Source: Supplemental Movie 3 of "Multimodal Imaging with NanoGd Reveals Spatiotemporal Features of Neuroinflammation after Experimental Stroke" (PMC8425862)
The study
The authors permanently occlude the distal middle cerebral artery in mice, inject a fluorescent gadolinium nanoparticle (NanoGd) intravenously one day later, and combine MRI with two-photon microscopy in the living brain to learn what the nanoparticle signal represents.

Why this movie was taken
It belongs to a set filmed in three cortical areas (extralesional, border zone, ischemic core) through a thinned skull in anaesthetised CX3CR1-eGFP/+ mice. The text assigns this one to the ischemic core; whether it is the first session (about 8 h after injection) or the second (about 28 h) is not certain. Green: GFP in CX3CR1-expressing cells (microglia and monocyte-derived macrophages). Red: NanoGd; some autofluorescence or green leakage is possible. Yellow: overlap. Single merged panel, drift-corrected 2D time-lapse; stacks were taken every minute, depth 50–150 µm, field about 420 µm wide. Scale bar length not stated; no clock. Arrows and arrowheads were added by the authors.

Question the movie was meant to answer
What shapes and movements do the green cells have in this area, and where is the red signal relative to them over time?

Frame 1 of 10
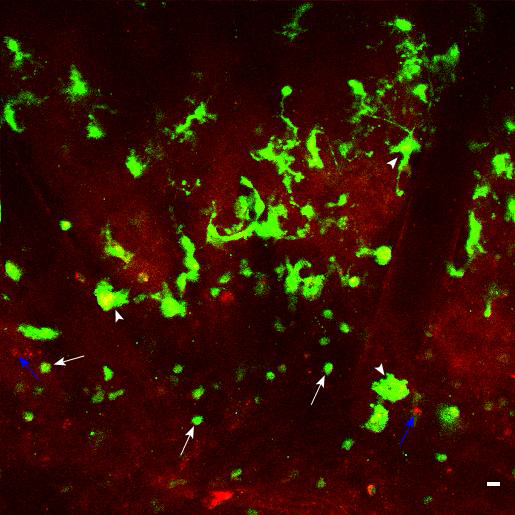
This is cortex about one to two days after its arterial supply was cut, with CX3CR1-GFP marking resident microglia and monocyte-derived macrophages. In healthy cortex, microglia are evenly tiled, with small somata and fine branches that constantly survey the tissue. Ischaemia starves them along with the neurons, while damaged vessels let in plasma and blood leukocytes. NanoGd, injected into the blood, can therefore leak into the tissue, be taken up by phagocytes there, or arrive inside cells that took it up in circulation. The movie asks which cells hold it and whether they move.

The tiled network is already lost here. In one part of the field, GFP cells are swollen, elongated or clumped, with few, thick or beaded processes, suggesting reactive or injured microglia, or macrophages. Elsewhere lie scattered, compact round cells about 8–10 µm across (white arrows), probably infiltrating monocytes, though shape alone cannot exclude rounded microglia. Dark oblique bands crossing the tissue are probably vessels whose blood carries little NanoGd.

NanoGd overlap is clear in the left arrowheaded cell, consistent with uptake; in the other two it is little above that of unmarked bright GFP cells, so bleed-through could explain it. A few small round GFP cells also overlap it. NanoGd also sits in spots outside GFP cells (blue arrows), perhaps in GFP-negative phagocytes or debris, and in a patchy haze that may be leaked particle or autofluorescence. Motility cannot be judged yet.

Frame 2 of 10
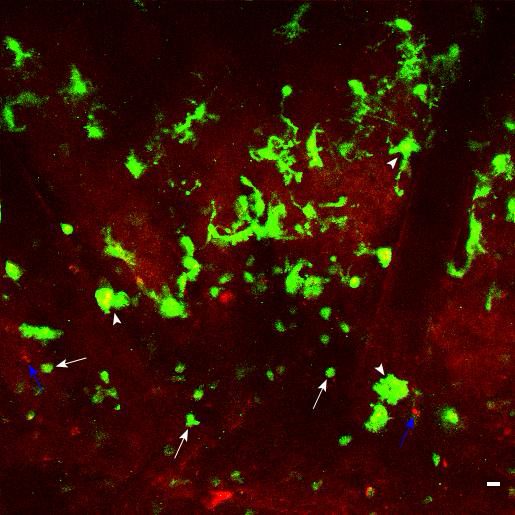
Two kinds of behaviour are separating. The small, compact GFP cells crawl: several shift by about half a cell width or less, and one arrowed cell changes from a smooth oval to a lobed shape as it moves. That fits amoeboid migration, in which actin-driven protrusions pull the cell through tissue, and strengthens the case for infiltrating monocytes, though it does not prove blood origin. Their different headings give no sign of a shared destination yet.

The large cells keep their places but remodel their edges. The NanoGd-overlapping cell on the left draws its ragged margin into rounded lobes, and others reshape their processes, so at least some are alive and not merely swollen remnants. 

NanoGd stays within the left arrowheaded cell, but some NanoGd outside the large cells moves. A GFP-negative spot near the dark, probably vascular, band on the left shifts about 8 µm, and another spot shifts about 4–5 µm toward the left cell's large neighbour, which now reaches an arm toward it. The left blue-arrowed cluster regroups, while a rounded deposit near the centre barely moves. An unlabelled phagocyte such as a neutrophil could carry the moving spots; one interval cannot distinguish transport from focus change.

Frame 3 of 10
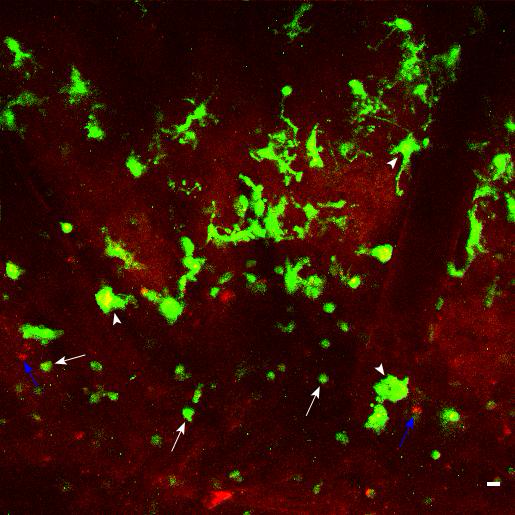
The compact GFP cells keep crawling while the large cells stay anchored and rework their processes, so the core now clearly holds a mobile and a sessile population. Two of the three arrowed round cells have moved about 6–8 µm, most of a cell diameter, one from the lobed shape back to a rounder one, as expected when an amoeboid cell extends a protrusion and then retracts its rear. The third has hardly moved. Headings still differ, which suggests local searching more than a common chemoattractant.

The left NanoGd-overlapping cell turns its second lobe into a tapered process, while its overlap stays in the cell body, as if held in an internal store. Nearby, its large neighbour's arm shortens and thickens, and the NanoGd spot that was approaching moves a further 9 µm or so and meets the arm's tip. The arm may be drawing in captured material, or a separate NanoGd-carrying cell may have arrived at it.

The GFP-negative spot near the dark band on the left advances another 7 µm on the same heading, which points to transport, perhaps by an unlabelled leukocyte. Both blue-arrowed clusters shift only slightly, and the central deposit stays put.

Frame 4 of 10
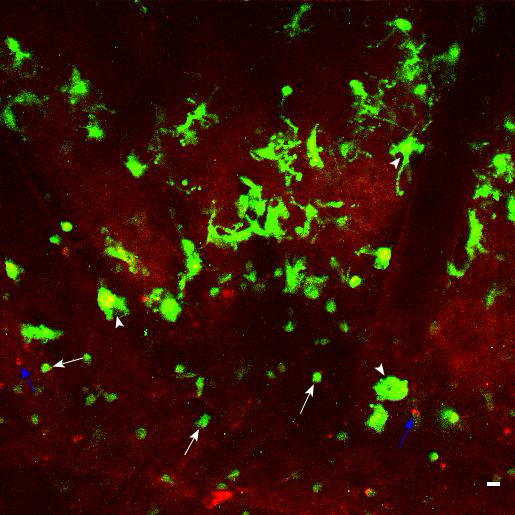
The compact GFP cells do not crawl at a steady pace; each seems to alternate between moving and pausing. The lower arrowed cell now travels about one and a half cell diameters and becomes longer and less even in outline, the arrowed cell near the large pair moves about half a diameter, and the leftmost stays almost still. Such stop-and-go movement fits amoeboid searching through damaged tissue, and paths still diverge. A small GFP cell also appears beside a bright round one on the left, probably entering from another depth.

The large cells remain anchored. The left NanoGd-overlapping cell pulls its tapered process back into a broad lobe, with overlap still in its body, so the extension was exploratory rather than a step of migration. Its neighbour's arm spreads into a ragged clump, and the NanoGd spot moves about 7 µm with it but stays at its outer edge, so uptake there remains unproven.

The GFP-negative spot on the left takes a third straight step of about 8 µm, toward the flank of the newcomer and round cell, and the left blue-arrowed cluster shifts by several micrometres, while the central deposit stays put. Carriage by unlabelled cells is now the best explanation for the straight course.

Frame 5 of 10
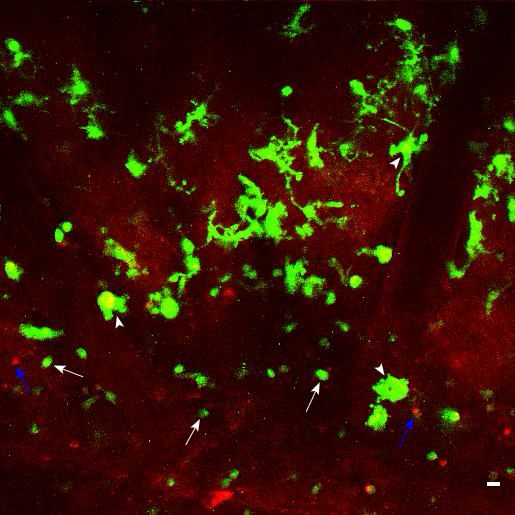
The mobile cells again switch pace, supporting stop-and-go migration. The leftmost arrowed cell, almost still before, now advances about half a diameter, and the cell near the large pair advances similarly while elongating. The lower arrowed cell slows and becomes smaller and dimmer, probably moving out of the imaged depth. All three shift toward the zone of large GFP cells, but other compact cells move away or stay put, so a shared chemoattractant remains unsupported.

Farther left, the newly arrived small cell moves up against its round neighbour, and the travelling GFP-negative NanoGd spot reaches its rim. The spot arrives by another step of about 7 µm on the line it was already following, so a passing NanoGd-carrying cell explains the meeting better than capture by the newcomer, although overlap in one plane cannot exclude contact.

The large cells stay anchored. The left NanoGd-overlapping cell rounds up around its overlap and narrows its lobe, the NanoGd spot beside its neighbour slows at that cell's edge, and an elongated cell nearby pushes out a stubby side branch. The left blue-arrowed NanoGd drifts only a few micrometres; the other blue-arrowed cluster and the central deposit barely move.

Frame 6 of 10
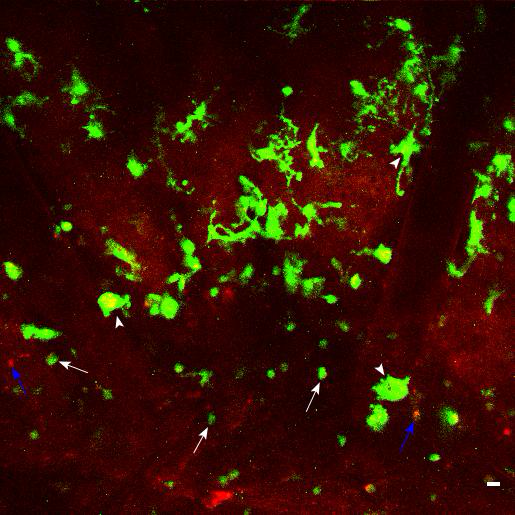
The compact cells keep searching independently. The lower arrowed cell turns and moves nearly a diameter away from the large GFP cells, the leftmost advances about half a diameter, and the third mostly reorients from oblique to upright. Last interval's shared direction was therefore brief, which weakens the case for one attractant. Other compact cells fade or appear, probably crossing the imaged depth.

Beside the bright round cell on the left, the small newcomer shrinks and dims, probably leaving the imaged depth, while the GFP-negative NanoGd spot travels on by nearly 9 µm and the round cell stays put. The spot keeps the heading it had before it met either cell, which favours its own unlabelled carrier over attachment to the newcomer.

A second NanoGd spot behaves differently: having come up to the left cell's large neighbour, it now holds still at that cell's edge. Neutrophils, which lack GFP in this reporter (PMC5097435), also become nearly immotile on touching microglia after stroke (PMC5854356), but this carrier is unseen.

The large cells keep remodelling in place. The left NanoGd-overlapping cell shortens its lower lobe and draws its side lobe into a narrow neck with a ragged tip, with overlap still in the body. The left blue-arrowed NanoGd shifts a few micrometres, while the other cluster and central deposit hold nearly still.

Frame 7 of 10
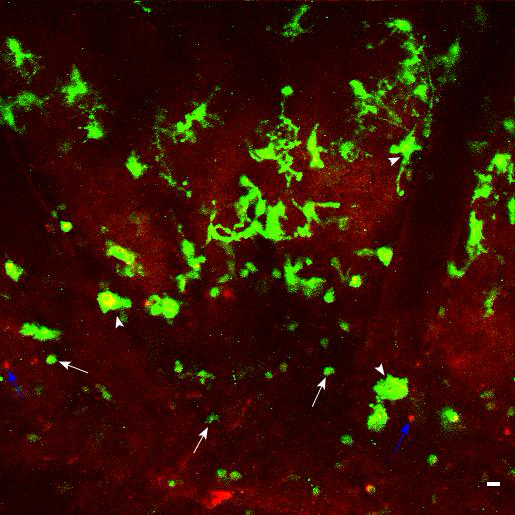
The second blue-arrowed NanoGd cluster, which had barely moved until now, shifts about 5 µm toward the large GFP pair and becomes more compact, while the left one moves a few micrometres. The travelling GFP-negative spot farther left goes another 8 µm along its line, and the central deposit stays put, so whole-field drift cannot explain these shifts; carriage by unlabelled phagocytes fits better, though the carriers are unseen and a focus change could contribute to the cluster's single shift.

The arrowed compact cells remain out of step. The one near the large pair advances about half a diameter and turns from upright to sideways, the leftmost pauses and rounds up, and the lower one stays but spreads an irregular edge, as if probing before its next move.

The large cells again reshape in place. The left NanoGd-overlapping cell fills its narrow neck into a tapered lobe while overlap remains in its body, and the NanoGd spot beside its neighbour still does not move. The elongated cell draws in its earlier side branch and puts out a short stub toward the central cluster. The travelling spot now lies clear of both the newcomer and the bright round cell, giving no sign of capture by either.

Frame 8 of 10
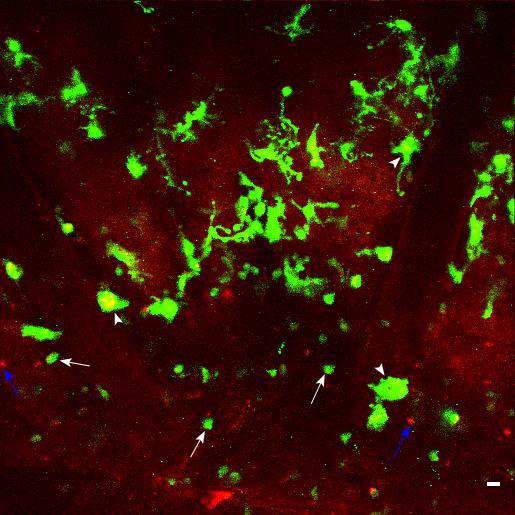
The sessile GFP cells go on rebuilding in place, and one cell process now reaches across to a neighbour. Between the large central cluster and the elongated cell, a gap of roughly 10 µm fills with a strand that is thick beside the cluster and tapers toward the elongated cell, so the two appear joined. Extension within one interval implies working actin and membrane supply despite the ischaemia; which cell supplied the strand, and whether they truly touch or merely overlap in depth, is unresolved. The left NanoGd-overlapping cell smooths its lobe into a pointed wedge, overlap still in its body. Its neighbour closes the cleft between its lobes, while the NanoGd spot shifts about 4 µm along its outer edge, still giving no sign of uptake.

The lower arrowed cell, irregular last time, rounds up, brightens and moves about half a diameter, consistent with probing before a step. The other two mainly change shape, so pauses remain unsynchronised.

Both blue-arrowed NanoGd spots shift only 2–4 µm, the right one without continuing its earlier run, while the central deposit stays fixed. The travelling GFP-negative spot farther left fades almost to background, perhaps leaving the focal plane.

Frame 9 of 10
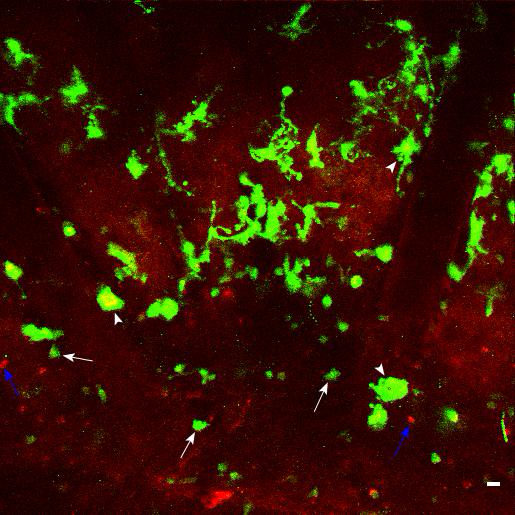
The link between sessile GFP cells proves short-lived. The thick strand shrinks to a thin thread at the central cluster, and its bulk now lies on the elongated cell as a stubby side branch, as if the process were extended and then largely withdrawn. This weakens the idea of a stable junction, though a depth change could thin it too. At the far left, a rounded NanoGd-overlapping GFP cell sends out a thin, bulb-tipped process about 14 µm long, so even cells holding particle still extend processes.

The left NanoGd-overlapping cell retracts its wedge and rounds up around its overlap. Its neighbour splits into two lobes again, and the NanoGd spot at its edge dims and shifts about 6 µm so that it lies just clear of the cell, further evidence against uptake there.

All three arrowed cells now move: the lower one by nearly a diameter and the others by about half, with headings still different. The right one stretches and the leftmost shrinks and dims, perhaps leaving the imaged depth.

Both blue-arrowed spots and the central deposit hardly move. The travelling GFP-negative spot, however, brightens again farther along its line, as expected of a NanoGd-carrying cell that dipped briefly out of focus.

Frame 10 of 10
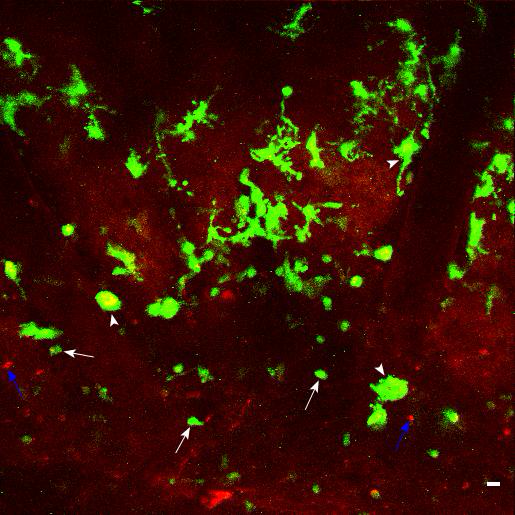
The mobile and sessile populations persist to the end of the movie. The arrowed cell near the large pair crawls about one diameter and tightens from ragged to a smooth oval. The lower one moves about half a diameter with a tapered tail trailing behind it, the polarised shape expected when an amoeboid cell retracts its rear. The leftmost pauses and dims. A compact cell brightens below the large pair, probably rising into the imaged depth.

Among the sessile cells, the thread to the central cluster is gone and the elongated cell's side branch ends in a rounded knob, which supports withdrawal over a stable junction. The left NanoGd-overlapping cell smooths into an oval with overlap still filling its body, consistent with retained internal cargo.

The travelling GFP-negative NanoGd spot takes another 9 µm step on its straight path, and the faint spot that had rested against the left cell's neighbour now lies well clear of it, so that cell did not keep it. The left blue-arrowed spot shifts by a few micrometres, the right one by about 1 µm, and the central deposit holds. NanoGd thus lies within some GFP cells, in moving GFP-negative spots and in fixed deposits; no capture has been seen.

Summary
In this ischaemic cortex, GFP cells form two populations whose behaviours persist from frame 1 to frame 10, probably about one minute per frame. Small, compact cells crawl in an amoeboid way. They stop and go out of step, changing between round, lobed and tailed shapes, and are probably infiltrating monocytes, though GFP cannot separate these from rounded microglia. Large, thick or clumped cells, probably reactive microglia or macrophages, stay in place but remodel. A strand joins an elongated cell to the central cluster in frame 8, thins in frame 9 and is gone by frame 10, so these cells still drive shape change despite the lost arterial supply. NanoGd overlap stays in the body of one anchored cell while its lobes retract and its profile shrinks by about 40%, ending as a smooth oval. Other NanoGd lies outside GFP cells: one spot travels about 70 µm in a nearly straight line, others move by micrometres, and a central deposit stays fixed throughout.

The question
The movie answers partly. Shapes and movements are clear: compact cells about 8–10 µm across crawl (frames 3, 4, 6, 9 and 10), while larger, irregular cells remodel without relocating (all frames, best in 8–10). NanoGd overlaps some GFP cells, most persistently the left arrowheaded one, which fits internal storage, and also a few small rounded cells; overlap in the other two arrowheaded cells is close to what bright GFP cells show anyway. It also lies in GFP-negative spots, fixed deposits and a diffuse haze. The left blue-arrowed spot drifts about 19 µm from frame 2 to 8, the right one about 8 µm overall, and an unarrowed spot travels farther, so unlabelled leukocytes probably carry some of the NanoGd. No capture was seen. Single-plane overlap, GFP leakage and autofluorescence leave true uptake, and the carriers' identity, unsettled.

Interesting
1. A GFP-negative NanoGd spot advances about 8 µm per frame, parallel to a dark band that is probably a vessel, and passes two GFP cells without stopping. Another approaches a large GFP cell that reaches toward it, rests at its edge in frames 5–7, then moves off. After stroke, microglia extend processes toward passing neutrophils, and neutrophils touching microglia nearly stop (PMC5854356); neutrophils lack GFP in this reporter (PMC5097435). Confidence in the movement is high, in the carrier low. A Ly6G reporter and a vessel dye would test it.

2. Two of the three arrowed compact cells wander locally: the lower one ends about 3 µm, and the one near the large pair about 8 µm, from where it began, after far longer paths. The leftmost instead drifts about 16 µm toward an elongated GFP cell. This could mean local search or confinement by debris. Confidence is moderate, as cells may be confused between frames. Three-dimensional tracking would test it.

3. Large and compact cells occupy largely separate zones throughout. This could mark a boundary in tissue survival or leukocyte entry, or a tilted imaging plane. Perfusion and cell-death dyes, with Ccr2-RFP and a microglial lineage label, would help.

4. The left arrowheaded cell goes from ragged to a smooth oval, keeping its overlap. It may be becoming a rounded phagocyte, pausing or dying. Confidence in the shape change is high, in its meaning low. Lysosomal and death reporters would distinguish these.

